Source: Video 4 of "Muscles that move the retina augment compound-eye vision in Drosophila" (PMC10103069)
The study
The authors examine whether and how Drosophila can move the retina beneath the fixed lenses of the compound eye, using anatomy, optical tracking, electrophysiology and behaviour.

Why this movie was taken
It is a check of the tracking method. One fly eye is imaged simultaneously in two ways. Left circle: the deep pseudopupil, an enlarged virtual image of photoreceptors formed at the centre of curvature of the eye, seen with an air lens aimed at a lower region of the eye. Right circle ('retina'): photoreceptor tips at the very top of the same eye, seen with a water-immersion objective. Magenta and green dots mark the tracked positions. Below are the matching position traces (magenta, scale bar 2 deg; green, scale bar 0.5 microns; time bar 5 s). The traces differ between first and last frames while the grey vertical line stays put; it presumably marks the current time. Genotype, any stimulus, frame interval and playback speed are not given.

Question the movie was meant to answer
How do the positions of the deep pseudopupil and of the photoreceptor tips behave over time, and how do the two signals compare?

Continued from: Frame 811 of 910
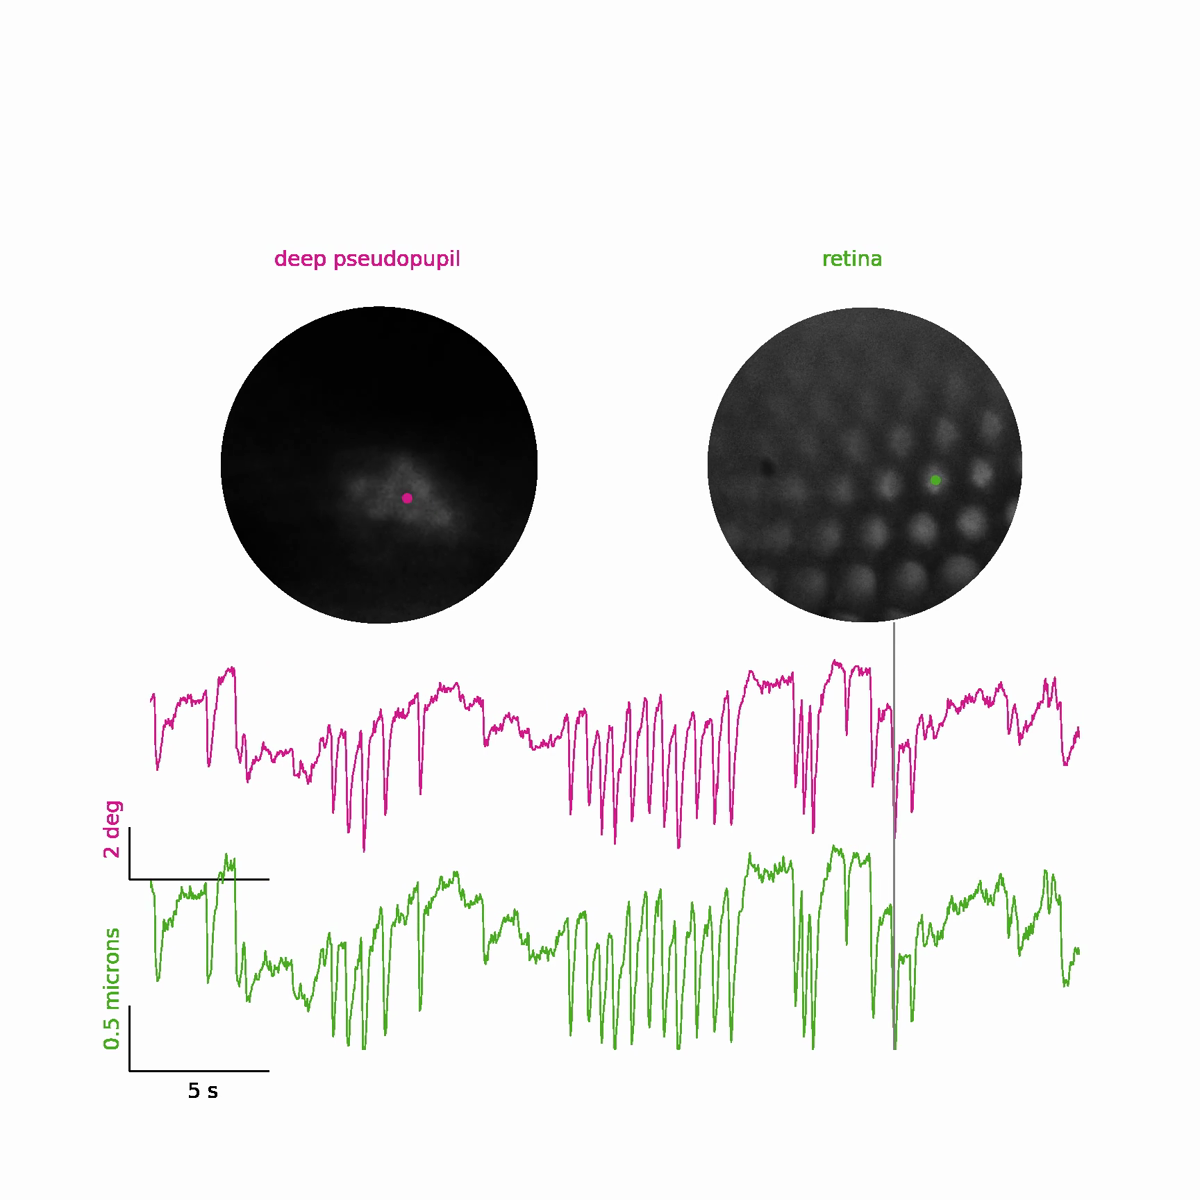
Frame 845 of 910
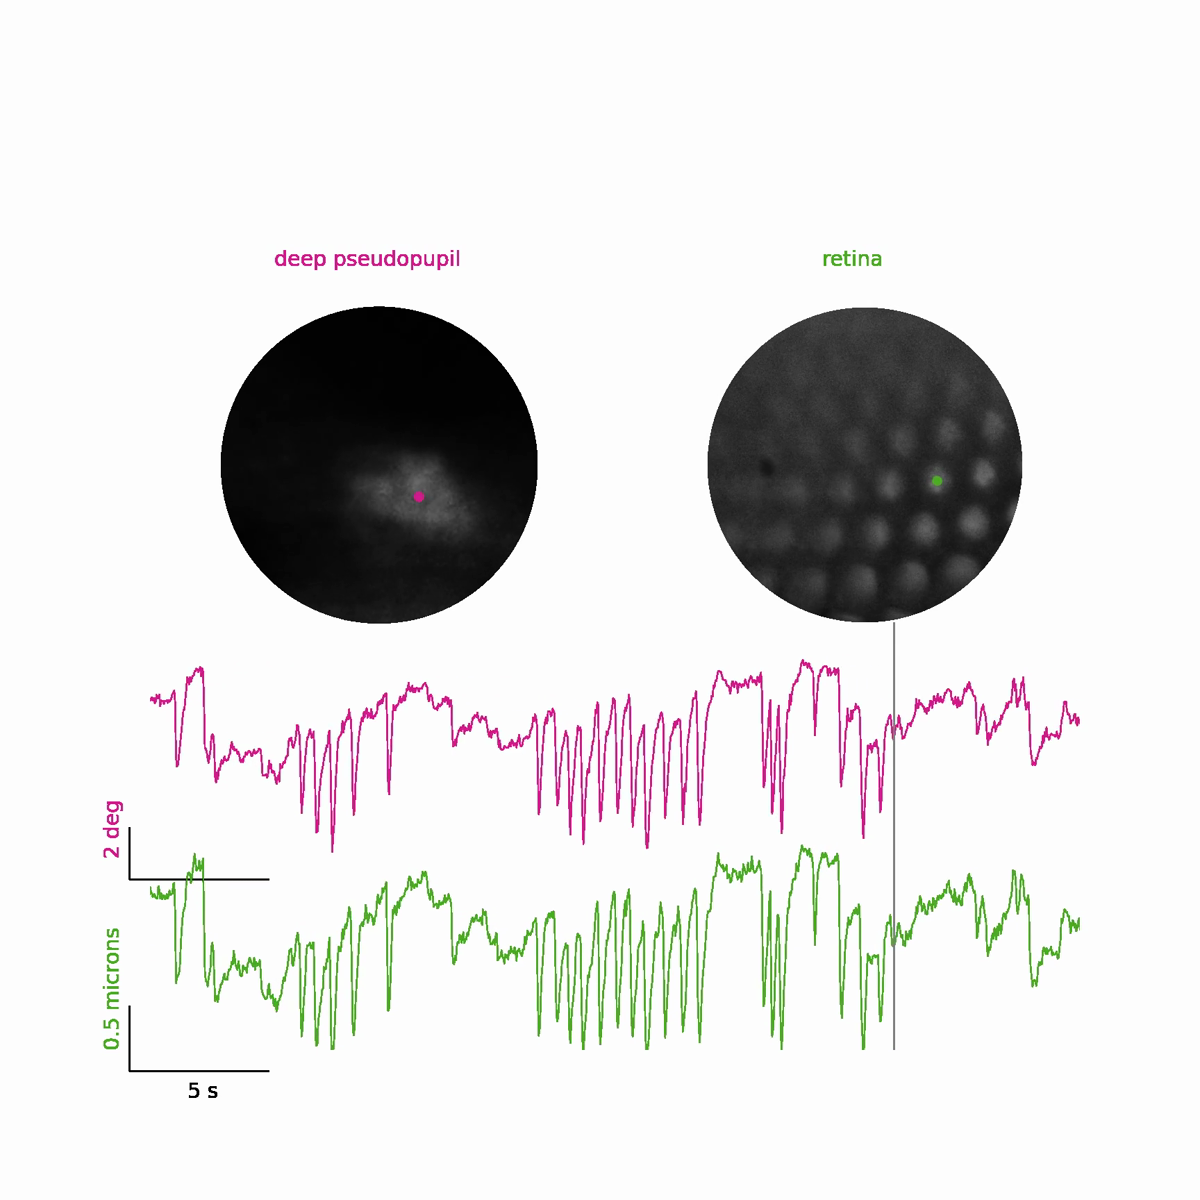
The retina paused partway back, flicked once more, then released much of the extra tension it seemed to have built up. It rebounded about 3.6 degrees from the deep trough but stopped roughly 1.5 degrees short of the previous pause, holding there for 0.3 to 0.4 s. A flick of only 2.6 degrees followed, about 0.65 s after the last. Its rebound covered some 3.7 degrees, nearly regaining the earlier pause level, before a small sag; the pseudopupil and tips now sit back from their trough positions.

Two successive pauses, each about 1.5 degrees lower, suggest that sustained tension rose in steps in the flicking muscle, or that an opposing pull weakened. The larger final rebound shows that the second step was mostly reversible, so slow tissue creep is less likely to explain it.

The tips moved about 0.5 microns in the flick and 0.8 in the rebound, or about 5.4 and 4.6 degrees per micron. As in both long bursts, the ratio is high when the retina starts from an already displaced position, although timing matches.

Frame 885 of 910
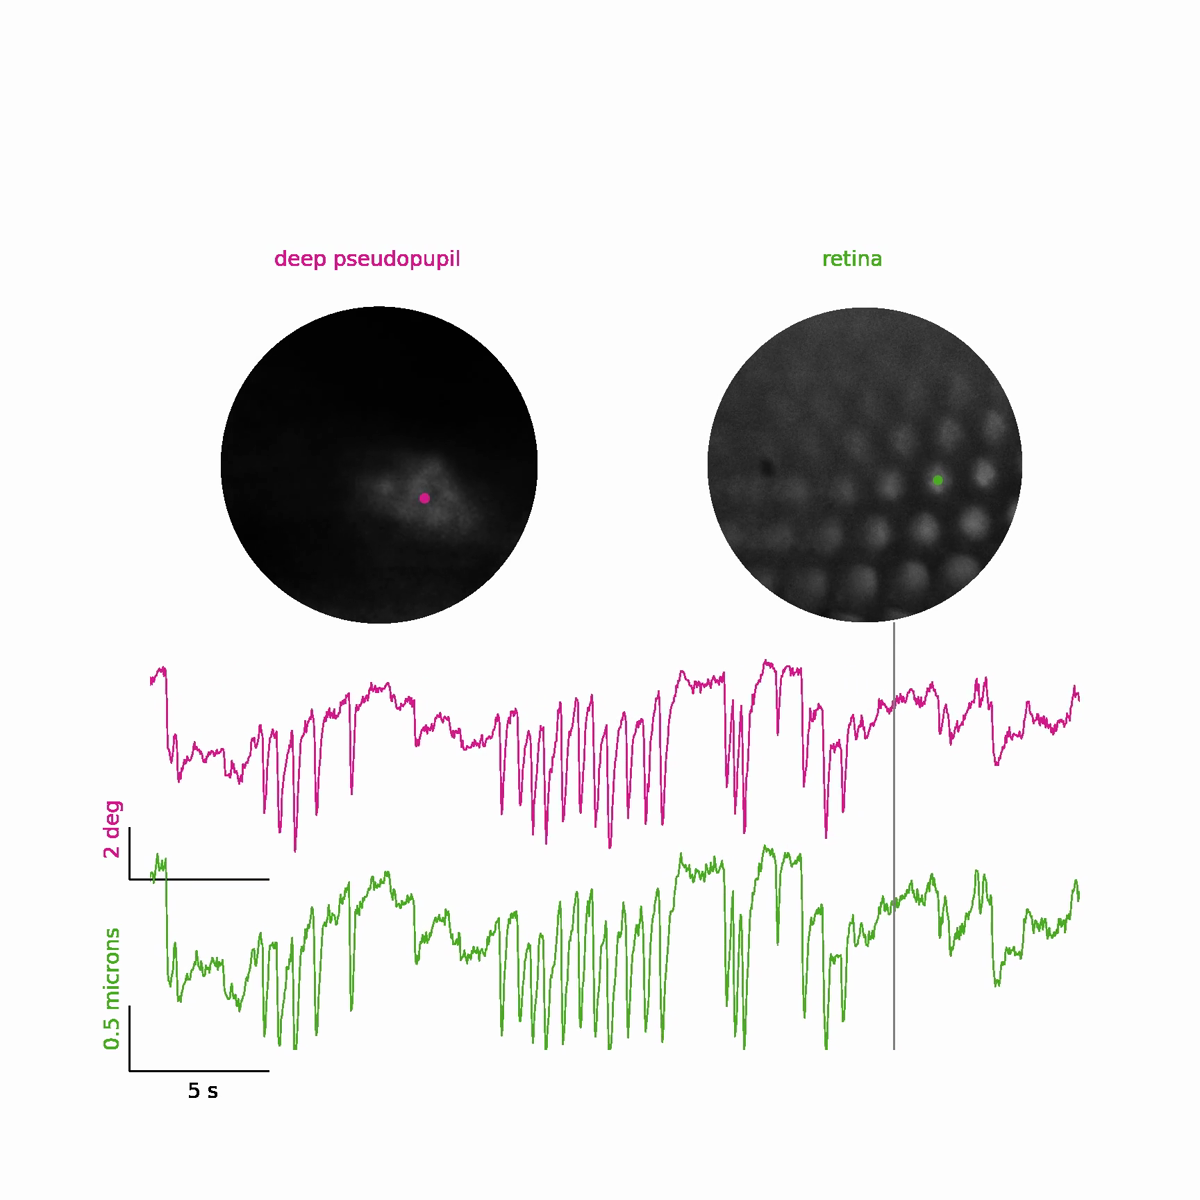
The retina is slowly giving up the rest of its extra tension, without making another full flick. It first wobbled by less than 1 degree for a few tenths of a second. It then climbed about 1.4 degrees over roughly 1 s, fast at first and then more slowly, and both tracked points shifted slightly in the recovered direction.

It has now passed the first of the two pauses noted earlier, but remains about 1 degree short of its old plateau. The offset that appeared in steps is therefore being undone gradually. The flicking muscle is probably losing sustained tone, or an opposing pull is strengthening. Slow viscoelastic recoil could produce the climb itself, but not easily the wobble before it. Nearly 2 s without a full flick means the quick drive has at least paused, while resting position keeps changing.

The tips moved about 0.33 microns during the climb, or roughly 4 degrees per micron. The two eye regions are again well matched for slow movement, after the looser ratio of the last pull.

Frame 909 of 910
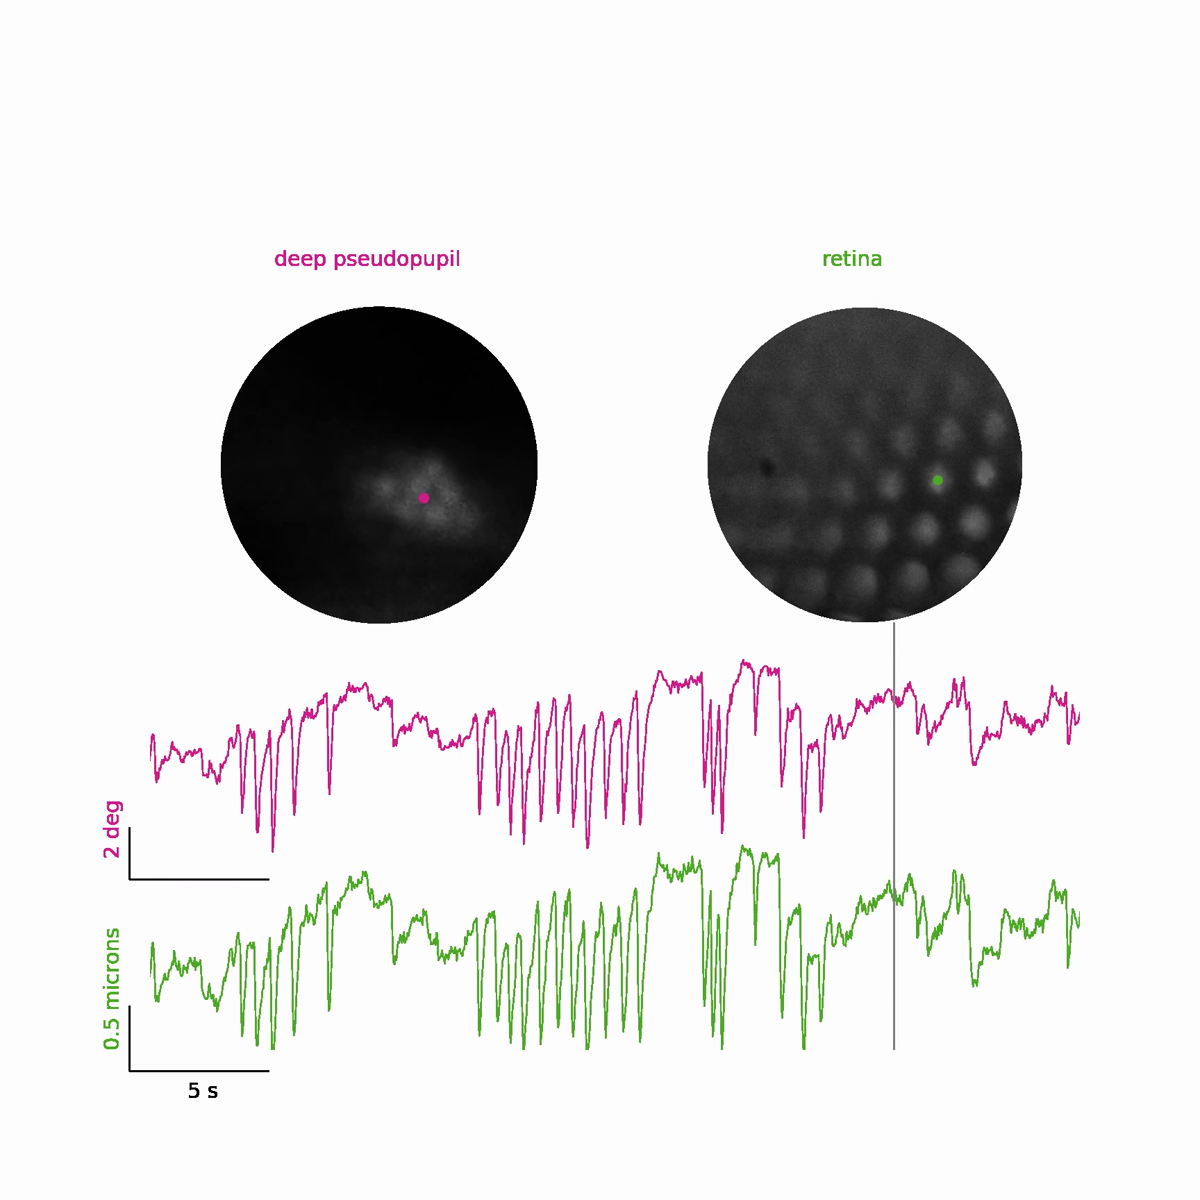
The retina has almost settled, with the slow release from the last note tapering off. Over about 0.8 s it edged roughly 0.4 degrees further in the recovered direction and then eased back slightly, and both tracked points barely moved. It remains about 1 degree short of its old plateau some 2.6 s after the last flick, so the presumed balance between sustained muscle tension and elastic or opposing pull has probably settled at a new value. The tips shifted only about 0.1 micron, close to their fluctuation, so the ratio cannot be tested here.

Across the movie, the deep pseudopupil and photoreceptor tips shared the timing of flicks, steps and drifts, usually near 4 degrees per micron but looser for some events. The plotted record ahead of the line keeps this match, including a later step of about 3 degrees that recovers slowly. This supports the pseudopupil as a good readout of coherent retinal movement, although the muscles remain unseen and these views alone do not exclude head motion.

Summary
The fly's lenses are fixed in cuticle, but the photoreceptor sheet beneath them moves, probably pulled by the pair of intraocular muscles known in each Drosophila eye (PMC8944591). Sliding the rhabdomere tips sideways should turn each receptor's line of sight. By the plotted time bar, the movie covers about 30 s (roughly 30 frames per second of record).

The retina made brief flicks at about 0.6 and 2.5 s, then stepped at about 3.5 s to an offset held, with a sag, for some 3 s. Five flicks followed between 7 and 10 s, then slow recovery, a step near 12.4 s and drift. From 15.4 to 21.2 s it made eleven flicks of roughly 4 to 5 degrees, near two per second. It then held a strongly recovered position, interrupted by a triplet near 24 s and a smaller flick at 25.4 s. Three more flicks, with stepwise incomplete returns, ended by about 28 s, and the retina slowly recovered. Fast flicks thus seem to ride on changing tone.

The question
The deep pseudopupil and photoreceptor tips move together in time, with no lag as long as one frame (correlation 0.99), through single flicks (frame 65), held offsets (145), slow drift (365), rapid bursts (541 to 657) and plateaus (695, 777). Neighbouring ommatidia that were not marked move with the tracked one. Amplitudes agree near 4 degrees per micron overall, but the conversion bends: about 3.8 when the retina is well recovered, rising to about 5 when it is strongly displaced, even for troughs not cut off by the plot. The two regions may move by unequal amounts there, or the optics may be nonlinear. The pseudopupil is therefore an excellent guide to timing and a good but not perfectly linear guide to size.

A dark speck in the retina view does not follow the flicks while the ommatidial spots do. If it lies on the cornea, this argues against head motion; if on the optics, it says nothing. In the study's recording of a flying fly (Video 8), one eye flicks repeatedly while the other moves little, so similar flicks there are not simply head motion.

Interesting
1. Large flicks always go the same way, at intervals from about 0.3 to over 1 s. One muscle may fire in bursts at adjustable rates, or a steadily active muscle may briefly release: in larger flies, drops in tonic firing accompany scanning (PMC4126468). Light-triggered photoreceptor contractions are of similar size (PMC8894348), but no flash shows before the flicks and they would not explain the held offsets. I am fairly sure of the pattern, but not of the cause. Recording or imaging calcium in retinal motor neurons, then silencing them, would test it.

2. The retina holds several plateaus and sometimes reverses during slow recovery. Viscoelastic recoil alone explains this poorly, so graded tone or opposing muscles seem likely (moderate confidence). Silencing each muscle separately should remove either holds or flicks; stretching relaxed tissue would measure passive recoil.

3. Flicks of 4 to 5 degrees approach the angle between neighbouring ommatidia, about 4.5 to 5 degrees (PMC5584993). Each could sweep a receptor's view nearly onto its neighbour's, perhaps refreshing a static image or sampling finely. The size match is reasonably firm if the plotted degrees are visual angle; the function is a guess. Mapping photoreceptor receptive fields during flicks, and testing vision with the muscles silenced, would address this.

